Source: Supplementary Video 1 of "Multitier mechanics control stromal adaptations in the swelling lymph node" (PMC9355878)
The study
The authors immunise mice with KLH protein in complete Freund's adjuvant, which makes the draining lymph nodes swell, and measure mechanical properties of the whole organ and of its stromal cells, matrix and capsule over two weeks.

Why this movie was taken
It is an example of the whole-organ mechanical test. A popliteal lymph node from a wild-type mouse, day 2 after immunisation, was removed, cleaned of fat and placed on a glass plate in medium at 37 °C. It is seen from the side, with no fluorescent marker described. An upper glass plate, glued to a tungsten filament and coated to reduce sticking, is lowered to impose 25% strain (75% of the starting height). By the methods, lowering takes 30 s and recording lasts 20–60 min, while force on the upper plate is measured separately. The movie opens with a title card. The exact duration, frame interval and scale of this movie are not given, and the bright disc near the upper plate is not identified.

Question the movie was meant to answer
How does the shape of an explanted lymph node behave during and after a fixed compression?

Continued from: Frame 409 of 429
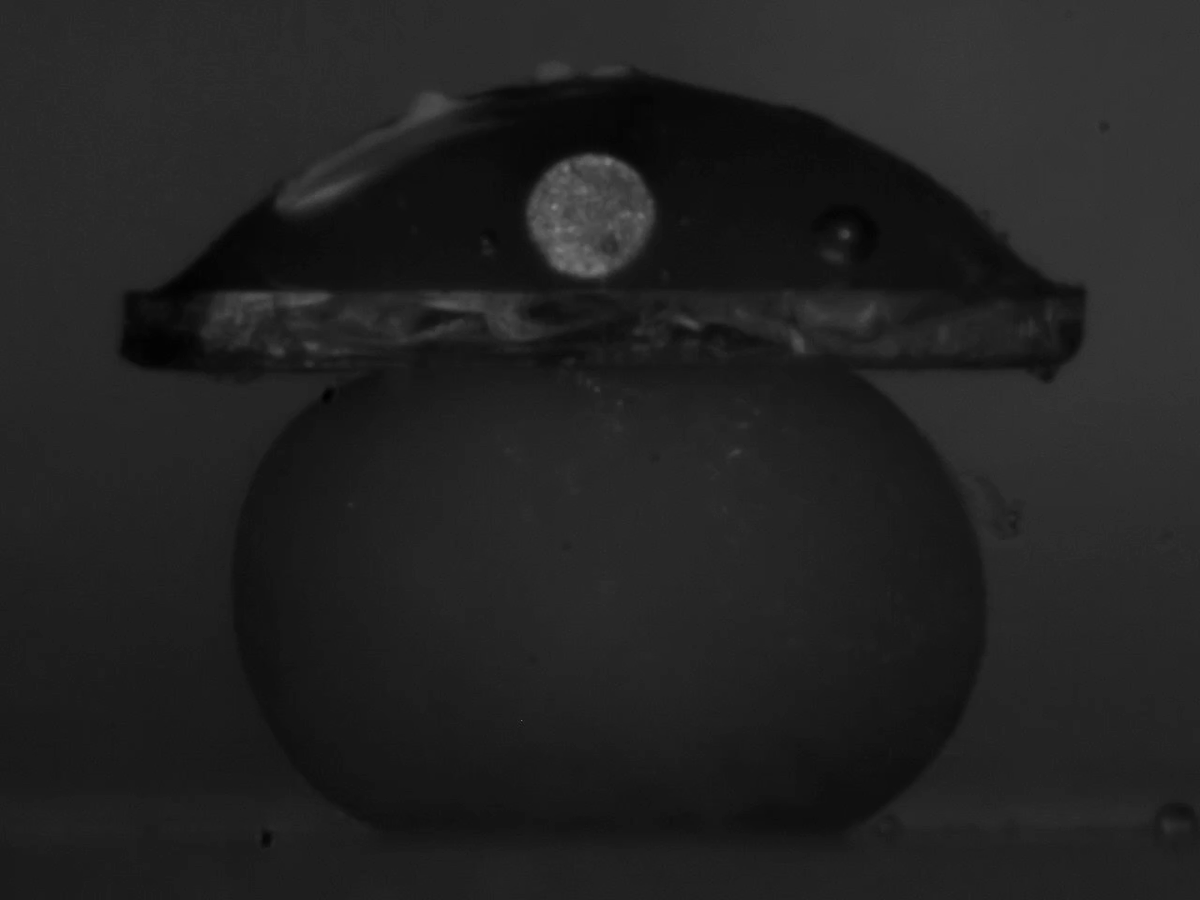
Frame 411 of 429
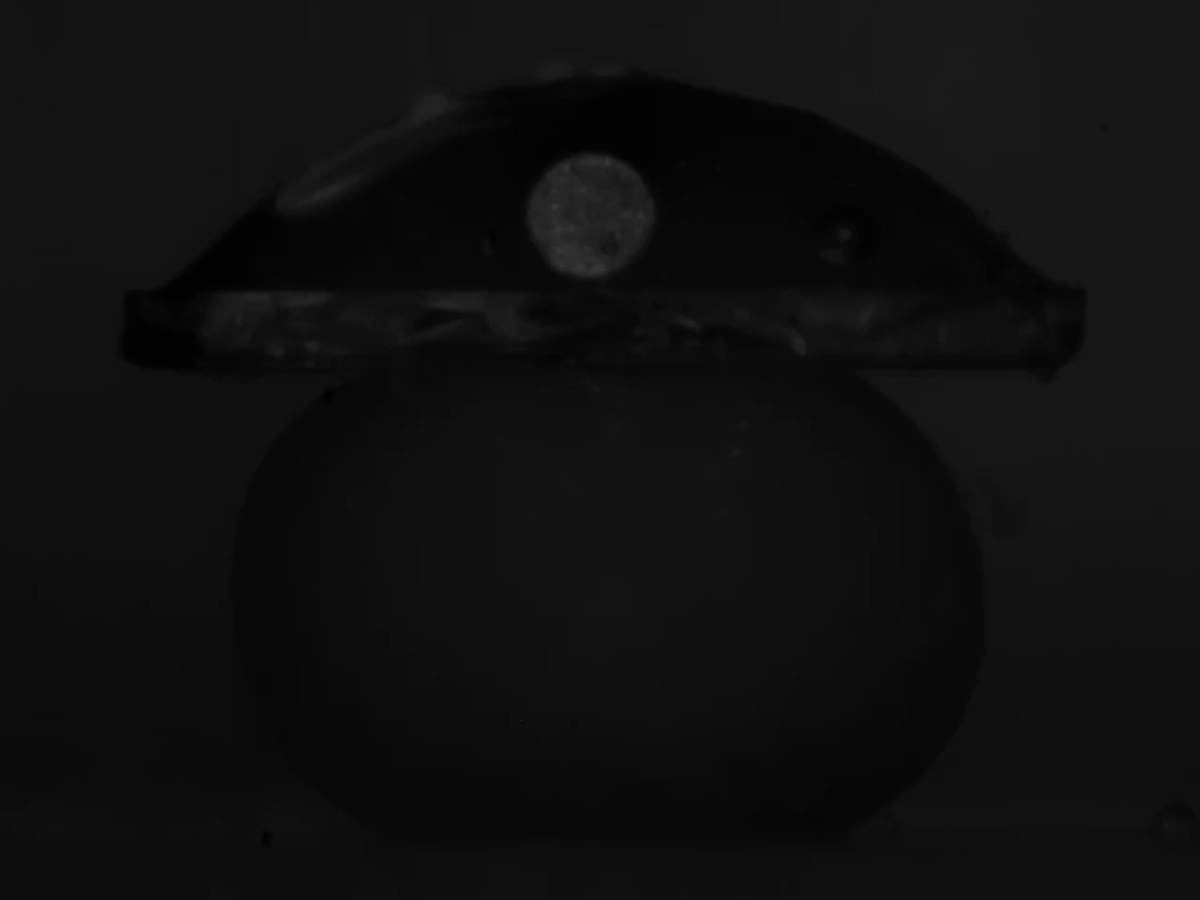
The node shows no change here that could count as behaviour: the frozen picture continues to fade, with node, plates and medium darkening alike. These last frames add no hold time and no new evidence about the tissue.

The movie also fades with the plate still down, so it leaves open whether the node would spring back. Prompt rounding on release would suggest that the capsule and reticular network had stored elastic tension; a lasting flattened shape would suggest that cells had rearranged, fibres had slipped or fluid had been lost. What the movie does support is that the capsule stayed closed around its displaced contents, without visible rupture, up to the end of loading at about 24% strain. Late creep or collapse during the hold was not filmed for us to judge.

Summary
A lymph node behaves here as a closed, flexible body: a capsule and a contractile reticular network surround packed lymphocytes and fluid. The explanted node starts rounded, with limited plate contacts (frames 121–122). The plate starts down near frame 131 and descends fairly steadily, taking off about 4% of its height by frame 166, 15% by frame 246 and 22% by frame 290. It reaches about 24% at frame 304, where the picture freezes. The captioned 30 s for loading implies roughly 0.2 s per frame; no clock is shown.

The node first flattens at its poles, then bulges gently, ending only 4–5% wider. Surface specks sink by about 40% of the plate's travel early and about 30% late, so the part above them shortens most throughout. Both contacts broaden to just over 60% of the equatorial width, without visible tearing. Passive deformation probably dominates loading. The captioned 20 min hold is represented by one repeated still (frame 304 into the closing fade), so cell rearrangement, fibre slip, fluid flow or reticular-cell actomyosin could relax stress in it, but nothing of the hold is shown.

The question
The movie answers the first half of the question. During compression the node shortens by about a quarter, flattens at both ends and bulges modestly, remaining smooth and convex (frames 121, 166, 246, 290 and 304; base exposed from frame 247 until the second caption). The final profile encloses roughly the starting volume, within several percent, if depth changed like width, favouring redistribution over large fluid loss.

It does not answer the second half. After frame 304 the same image is repeated, grain included, so the steady outline in frames 361 and 407–411 cannot show whether the node held its shape, crept or sagged after loading. Nor can the movie show force decay, slow seepage, depth changes or recovery after release.

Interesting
1. The capsule may need very little extra area. From the outlines, I estimate only about 2% more surface at 24% strain, within an error of several percent, mostly through bending and slight equatorial stretch. Confidence is low to moderate, because depth is unseen and loose tags blur the starting outline. Imaging from two sides, with collagen second-harmonic imaging before and during compression, would test it.

2. Stress might relax with or without a change in outline, and this movie cannot tell, because its hold is a still. In other work, reticular-network tension follows actomyosin (PMC9355877), so active relaxation is plausible but unproven here. Timestamped force and shape through the hold, with tracked lymphocytes and fluid tracer, and nodes treated with myosin inhibitor or depleted of reticular cells, would separate cell movement, drainage and contractility.

3. The base spreads unevenly, and the favoured edge switches: up to about 15% strain it spreads more on the side away from the dark patches, then mainly beneath them. The node starts resting off-centre, so settling or a slight roll may explain this more simply than a soft hilum or medulla; uneven adhesion is also possible. Confidence is low, because the caption and tags blur the early contact. Repeating compression with the node rotated, then mapping stiffness and histology, would show whether the asymmetry follows the anatomy.

